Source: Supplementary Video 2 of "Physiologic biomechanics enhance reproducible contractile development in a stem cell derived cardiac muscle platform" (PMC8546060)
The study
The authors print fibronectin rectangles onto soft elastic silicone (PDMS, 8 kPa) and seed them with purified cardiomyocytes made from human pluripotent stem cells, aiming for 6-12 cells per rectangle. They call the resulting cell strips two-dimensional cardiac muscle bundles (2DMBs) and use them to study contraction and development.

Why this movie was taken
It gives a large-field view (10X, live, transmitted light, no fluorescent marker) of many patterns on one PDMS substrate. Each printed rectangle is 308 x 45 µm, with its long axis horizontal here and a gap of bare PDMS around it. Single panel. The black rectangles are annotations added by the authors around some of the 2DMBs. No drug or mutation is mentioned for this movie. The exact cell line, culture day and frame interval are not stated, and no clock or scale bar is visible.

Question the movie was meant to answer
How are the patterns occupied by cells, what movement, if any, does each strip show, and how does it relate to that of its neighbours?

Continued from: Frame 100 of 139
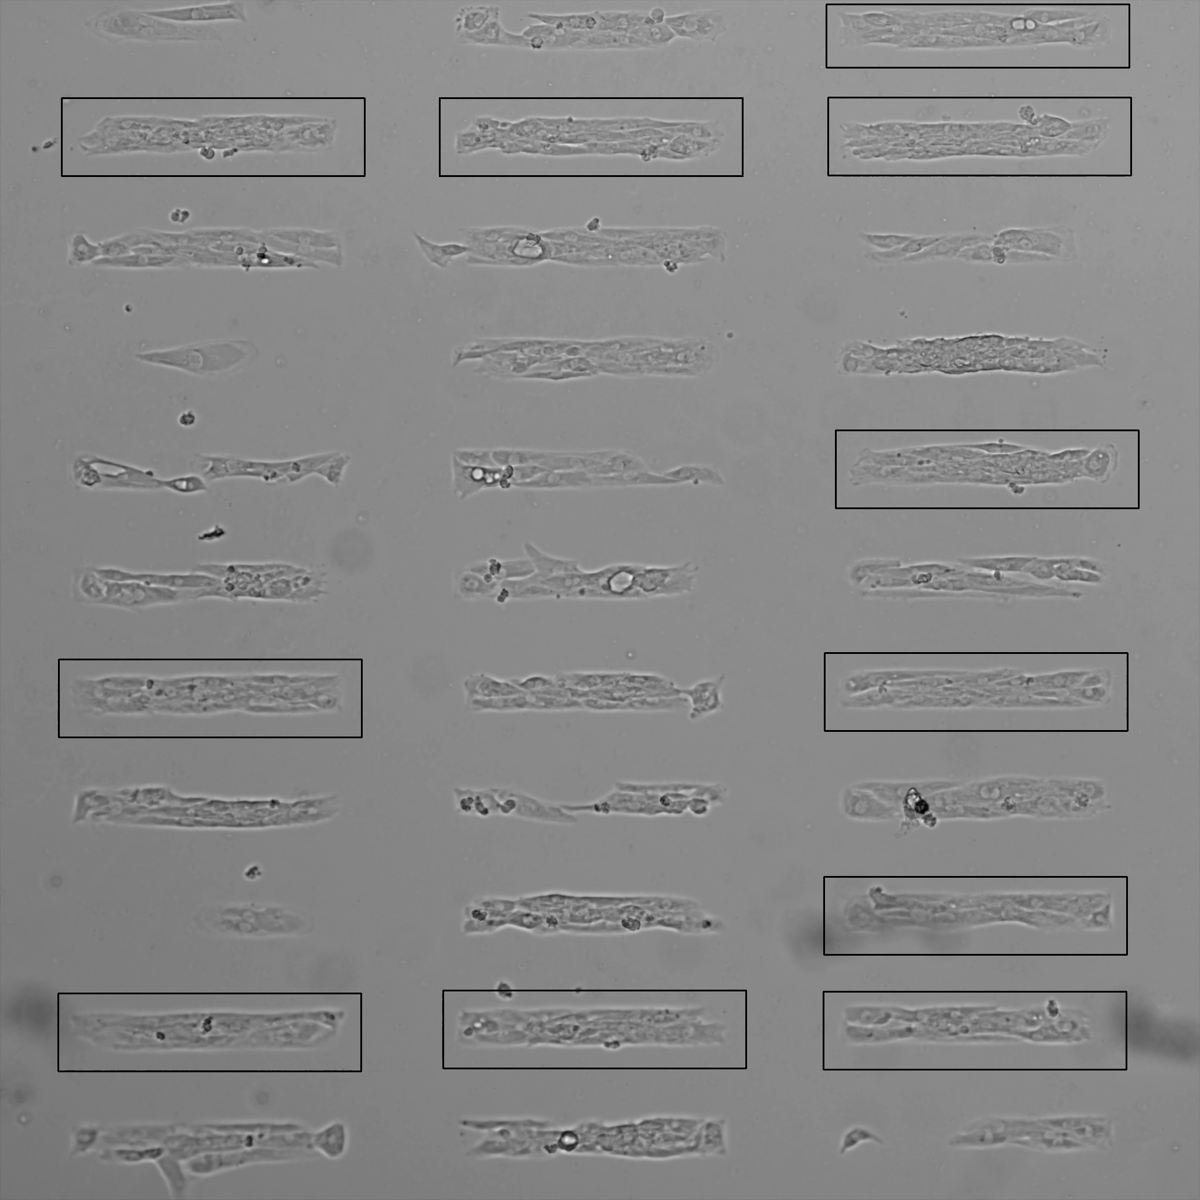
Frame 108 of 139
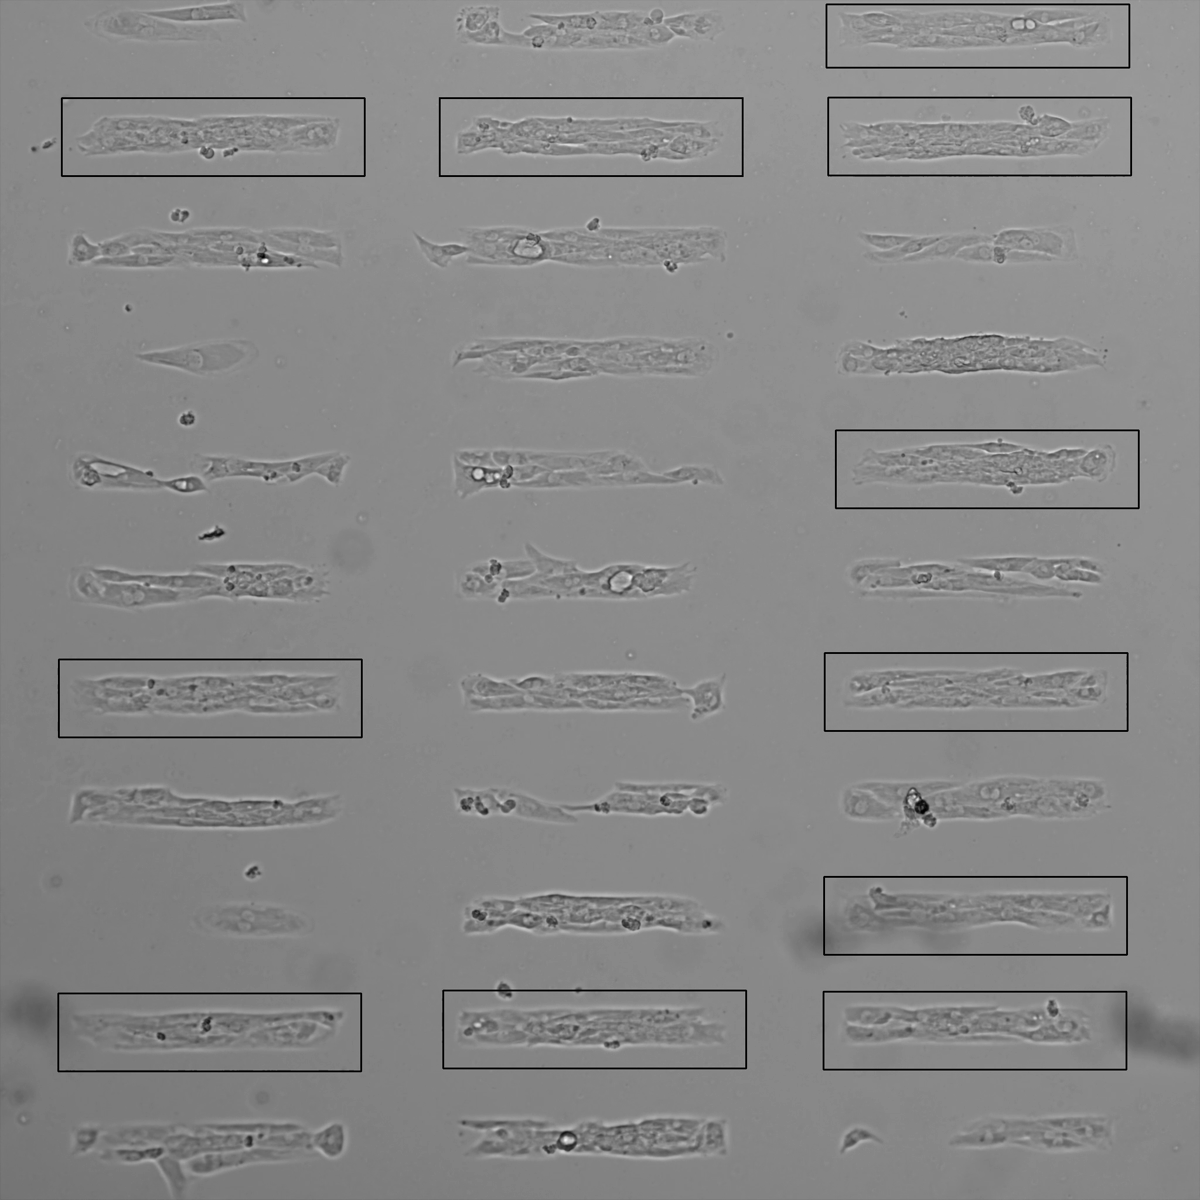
The unboxed strip below the mid-height boxed one in the left column relaxes for a third time. Its two ends move outward in opposite directions and the dark body on its upper edge travels with the nearer end, as expected when crossbridges detach and the silicone pulls the adhesions back apart. Its three releases are about 38 frames apart, a steady rhythm that favours beating over creep. The upper left boxed strip also re-extends fully, and the lone cell returns to its long, smooth state.

In the right column, the mid-height boxed strip contracts: the cells at one end become more compact and higher in contrast, and both ends draw inward. The boxed strip below the densely packed one also starts a contraction near frame 104, its third, at the same 49-frame spacing as before. In the left column's mid-height boxed strip, a dark body shifts inward as a new shortening starts, while the strip directly below extends, again fitting separate pacing.

The densely packed strip rests between beats, its edges smooth. Occupancy is unchanged.

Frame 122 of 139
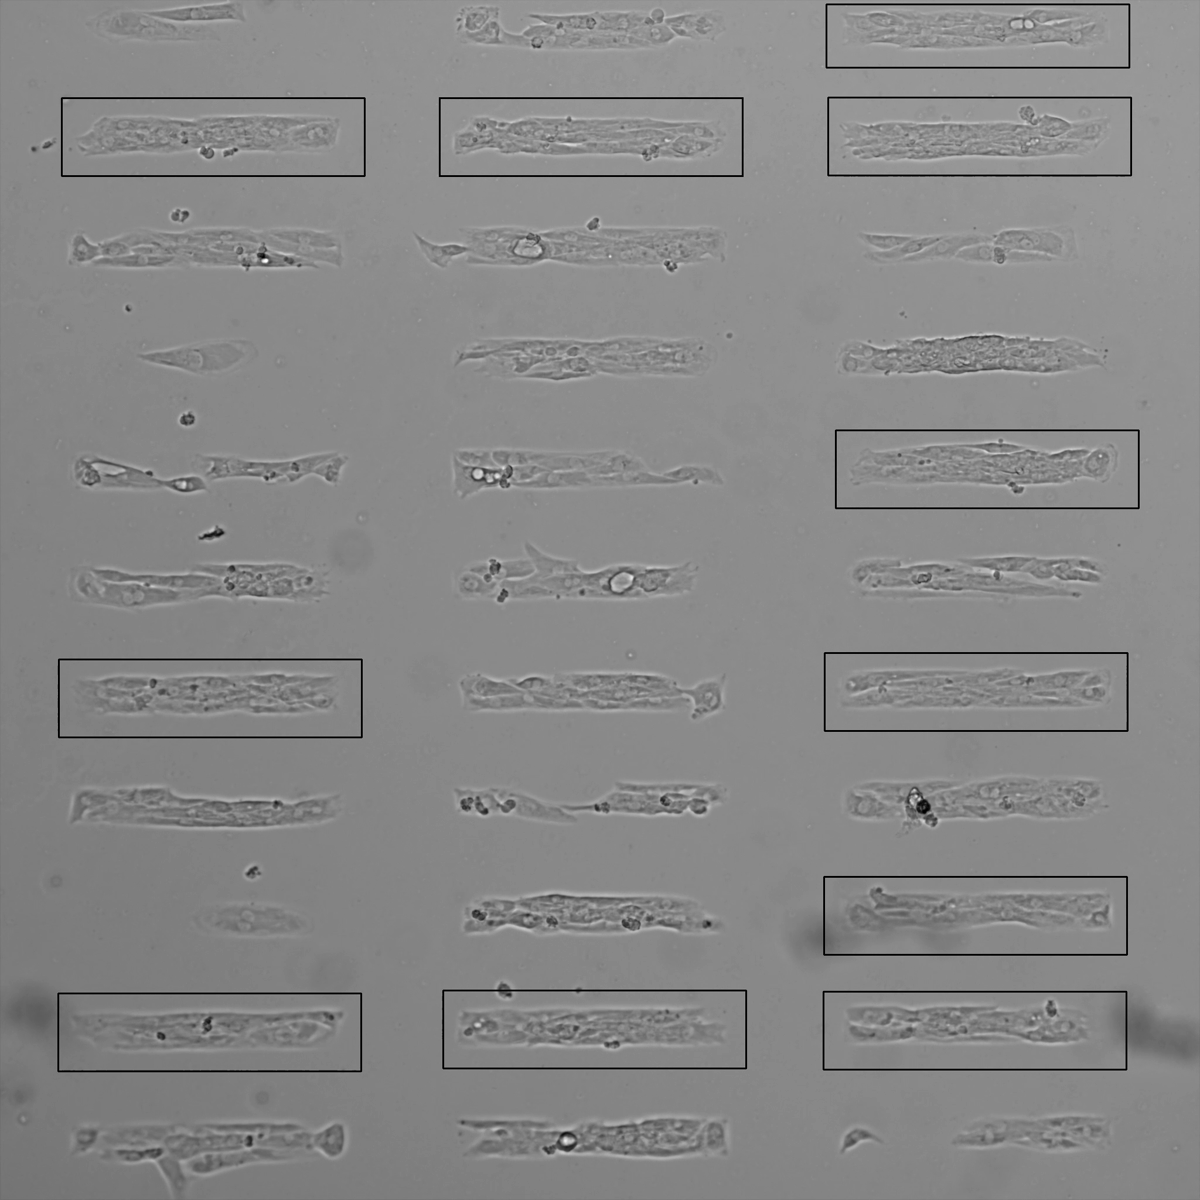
The mid-height boxed strip in the right column relaxes, completing the contraction of the last interval. Its compact, high-contrast end cells smooth out and move outward, and the opposite end extends too. The strip stays contracted at first, lengthens over a few frames around frame 116, then holds its longer state. That fits crossbridges releasing together in coupled cells once calcium falls, with the silicone recoiling quickly. Its three contractions began about 42 frames apart.

The loosely filled strip above and the boxed strip beyond it keep other times: the boxed strip reaches full shortening near frame 114 and is almost re-extended by the end, while the loosely filled one starts to shorten at about frame 111 and is still partly contracted. In the right column's lowest boxed strip, the dark body on the upper edge moves inward with a clear contraction, and the lone tapered cell begins its second shortening near frame 118, about 81 frames after its first. The top right boxed strip and the left mid-height boxed strip each contract as well. The densely packed strip rests. Occupancy is unchanged.

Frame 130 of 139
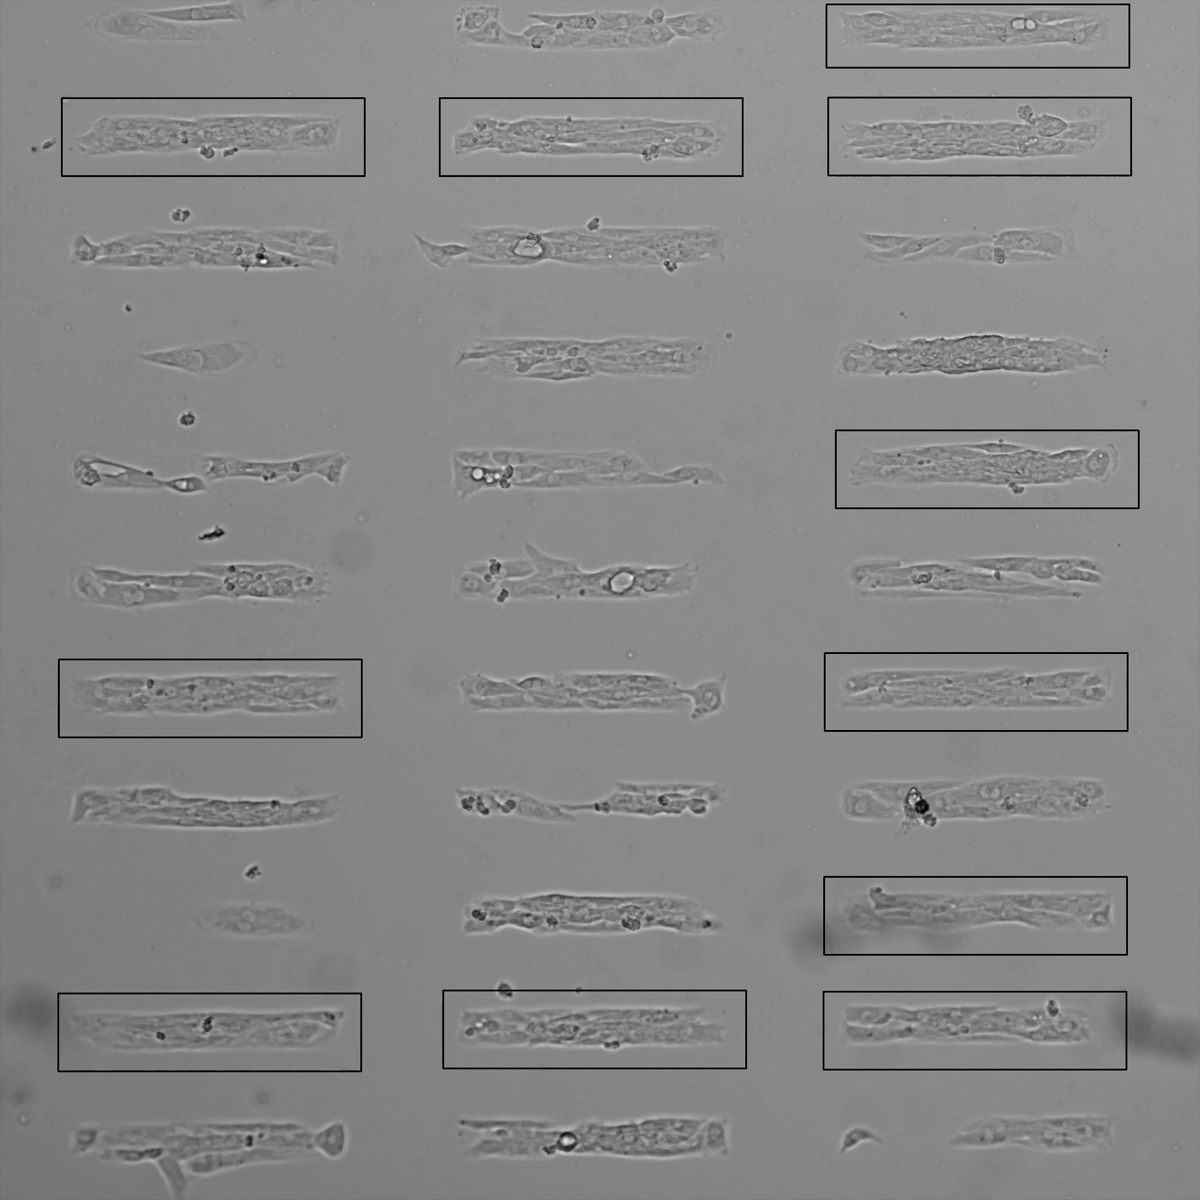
The unboxed strip below the mid-height boxed one in the left column shortens again from about frame 128: both ends and the dark body on its upper edge shift inward. This is its fourth contraction at a spacing of 38 frames, with crossbridges pulling the fibronectin attachments together on the yielding silicone. The boxed strip directly above goes the other way, its dark bodies moving outward as its own contraction is released; that strip's contractions began 64 frames apart, so the two cannot share one pacemaker.

In the right column, the strip with the large dark clump and the top boxed strip relax, while the mid-height boxed strip keeps the relaxed length it had reached. The second boxed strip from the top contracts and draws its attached dark body inward just as the strip above it comes to rest. The lone tapered cell reaches its shortest near frame 127. The two groups joined by a thin process contract together for a fourth time. The densely packed strip is only starting to move at the end. Occupancy is unchanged.

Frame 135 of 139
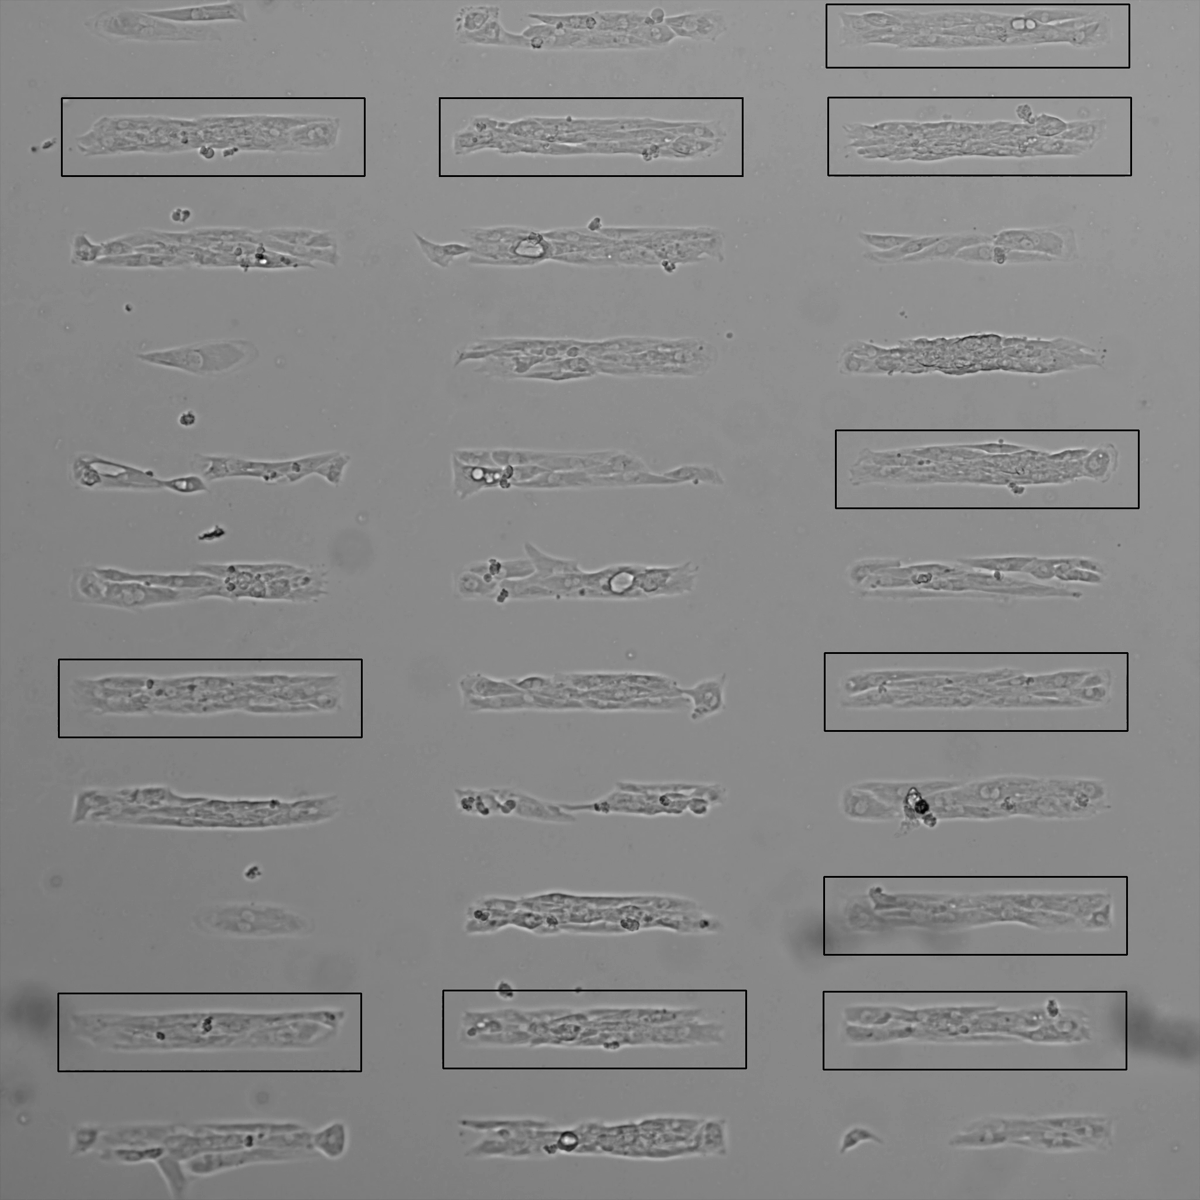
The crowded middle-column strip level with the lone cell contracts. Its ends and the dark bodies riding near them move inward from both sides, so the cells shorten together as crossbridges pull the fibronectin attachments toward each other on the yielding silicone. This is its third contraction, about 53 frames after the second began. The lone cell beside it holds still. The boxed strip below is also shortening, but it started a few frames earlier and its own contractions are about 64 frames apart, so this overlap is a coincidence of two rhythms rather than spread across bare PDMS.

The densely packed right-column strip contracts again as well: its margins become sharply notched and both tips draw in, 48 frames after its previous start. The sparsely filled strip above and the boxed one below stay at rest.

The middle strip with the large vacuole shortens, its attached dark bodies moving closer together, and the bottom middle strip contracts from about frame 132. Several middle-column strips thus pull at once, while the two groups joined by a thin process relax between them. Occupancy is unchanged.

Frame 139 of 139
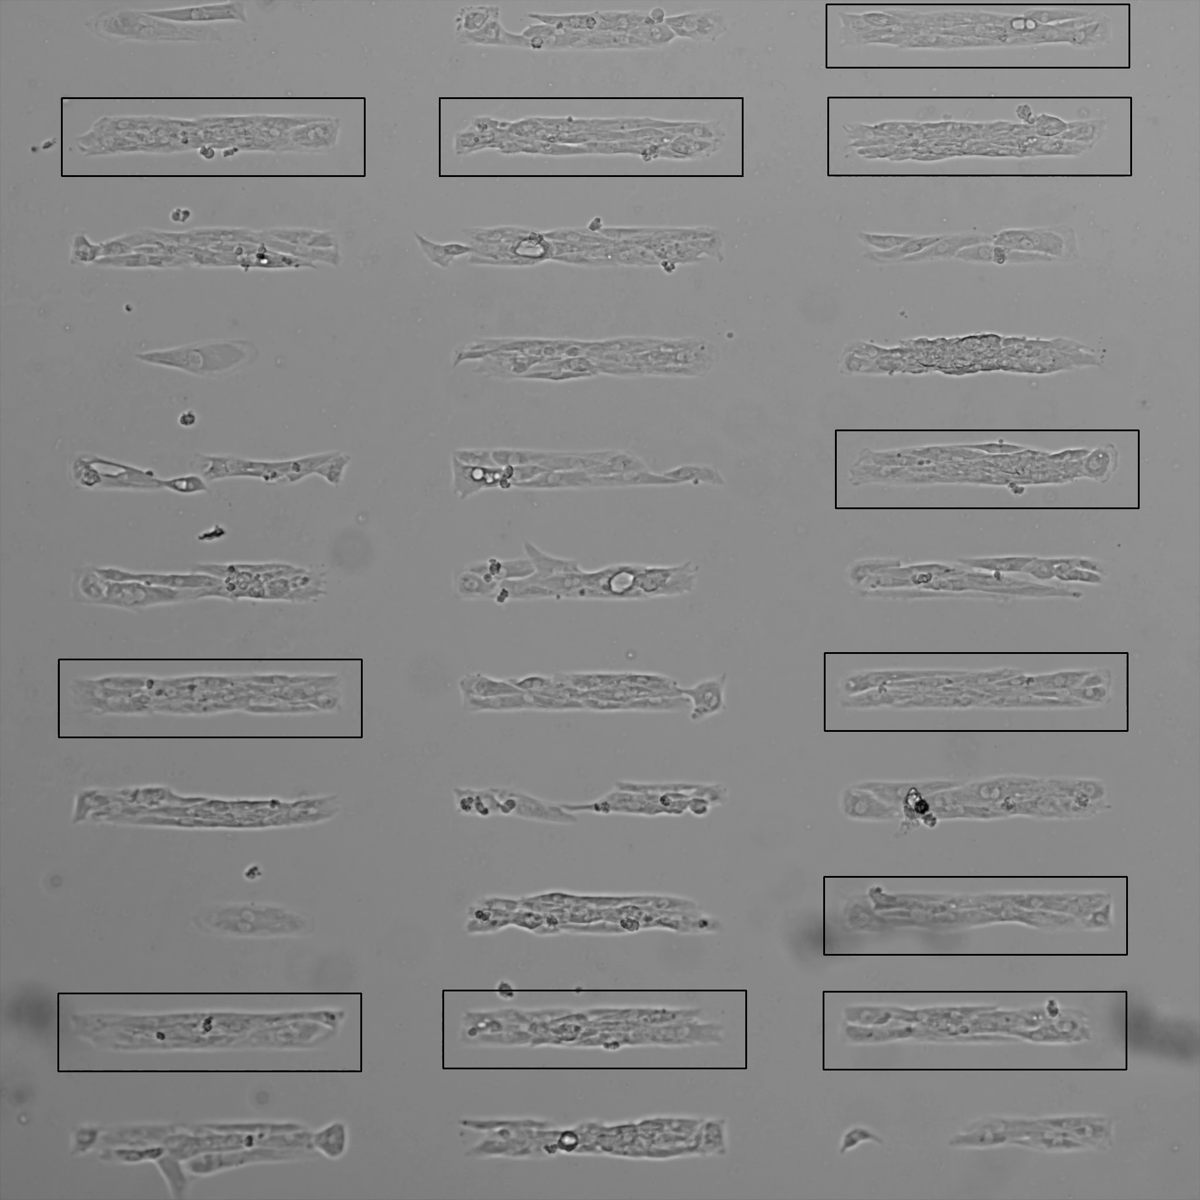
The movie ends with strips at every stage of the beat. The unboxed strip beneath the upper left boxed one starts to relax, both ends moving outward as crossbridges release and the silicone recoils, while the strips above and below it stay at rest. The two groups joined by a thin process finish relaxing together. The boxed strip in the upper middle column begins another contraction in the last two frames.

The crowded middle-column strip and the densely packed right-column strip are still shortening toward full contraction, the latter ruffled with its tips drawn in. The unboxed strip below the left mid-height box is held at its shortest, and most strips in the lower right column rest.

Across the movie, every occupied pattern contracts and re-extends, most of them two to four times. Spacing is steady within a strip but ranges from about 34 to 81 frames between strips, which shows independent pacing across bare PDMS; only the unknown frame interval prevents a rate in beats per minute. Occupancy is unchanged, so no migration between patterns is evident.

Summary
Human stem cell-derived cardiomyocytes adhere to fibronectin islands and beat there, shortening their strip against the yielding silicone, which re-extends it. Calcium, not imaged here, normally switches crossbridges on; its reuptake permits the recoil. Time is known only by frame number.

All 33 patterns contract and return to the same length, most two to four times. Shortening ranges from under 1% of length in some part-filled patterns to 4.6% in the boxed strip below the densely packed one. A typical contraction rises in about 7 frames, falls in about 6 and lasts about 12 at half height. The unboxed strip below the left mid-height box releases at frames 28, 67 and 104, every 38 frames. The densely packed strip contracts from frames 36, 83 and 131, ruffling as its tips draw in and smoothing as they return. Occupancy does not change.

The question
Occupancy is clear: every pattern holds cells, from one cell to a nearly full strip, with a few crossing edges. The 11 boxed strips are among the best filled and shorten more on average (median about 3.3% against 2.2%).

Each strip moves along its long axis, its two ends usually within half a frame of each other; some part-filled strips show lags of one to three frames. Spacing is steady within a strip but runs from 34 frames (two-group strip in the left column) to 81 (lone tapered cell). Adjacent strips are no more alike in rhythm or phase than distant ones, and a resting strip does not measurably change length when its neighbour contracts. Strips are therefore paced separately and are mechanically isolated at this resolution. Beats per minute remain unknown.

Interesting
First, two cell groups in the middle column, joined only by a thin process, beat together four times, 41 frames apart, one group leading by about a frame. Each shortens toward its own middle, so neither is dragged. The process probably conducts excitation. Confidence is moderate; calcium imaging before and after cutting it would test this.

Second, two isolated cells beat by themselves, and they are the slowest in the field (77 and 81 frames), while a small crescent-shaped cell in the bottom right pattern stays still. In other work, clusters beat more slowly than most isolated cells (PMC8178324), the reverse of this. Confidence that they beat is high; that cell number sets the rate, low. Counting nuclei against beat interval over many patterns would show.

Third, neonatal heart cells about 100 µm apart on an elastic gel can synchronise without contact (PMC5797104), yet these strips do not. Debris just beside contracting strips moves with them, so the silicone does deform locally, but probably too little reaches the next strip. The upper left boxed strip trails its lower neighbour by a similar delay in two cycles, probably by chance. Confidence is low; longer recordings across narrower gaps would test for phase locking.

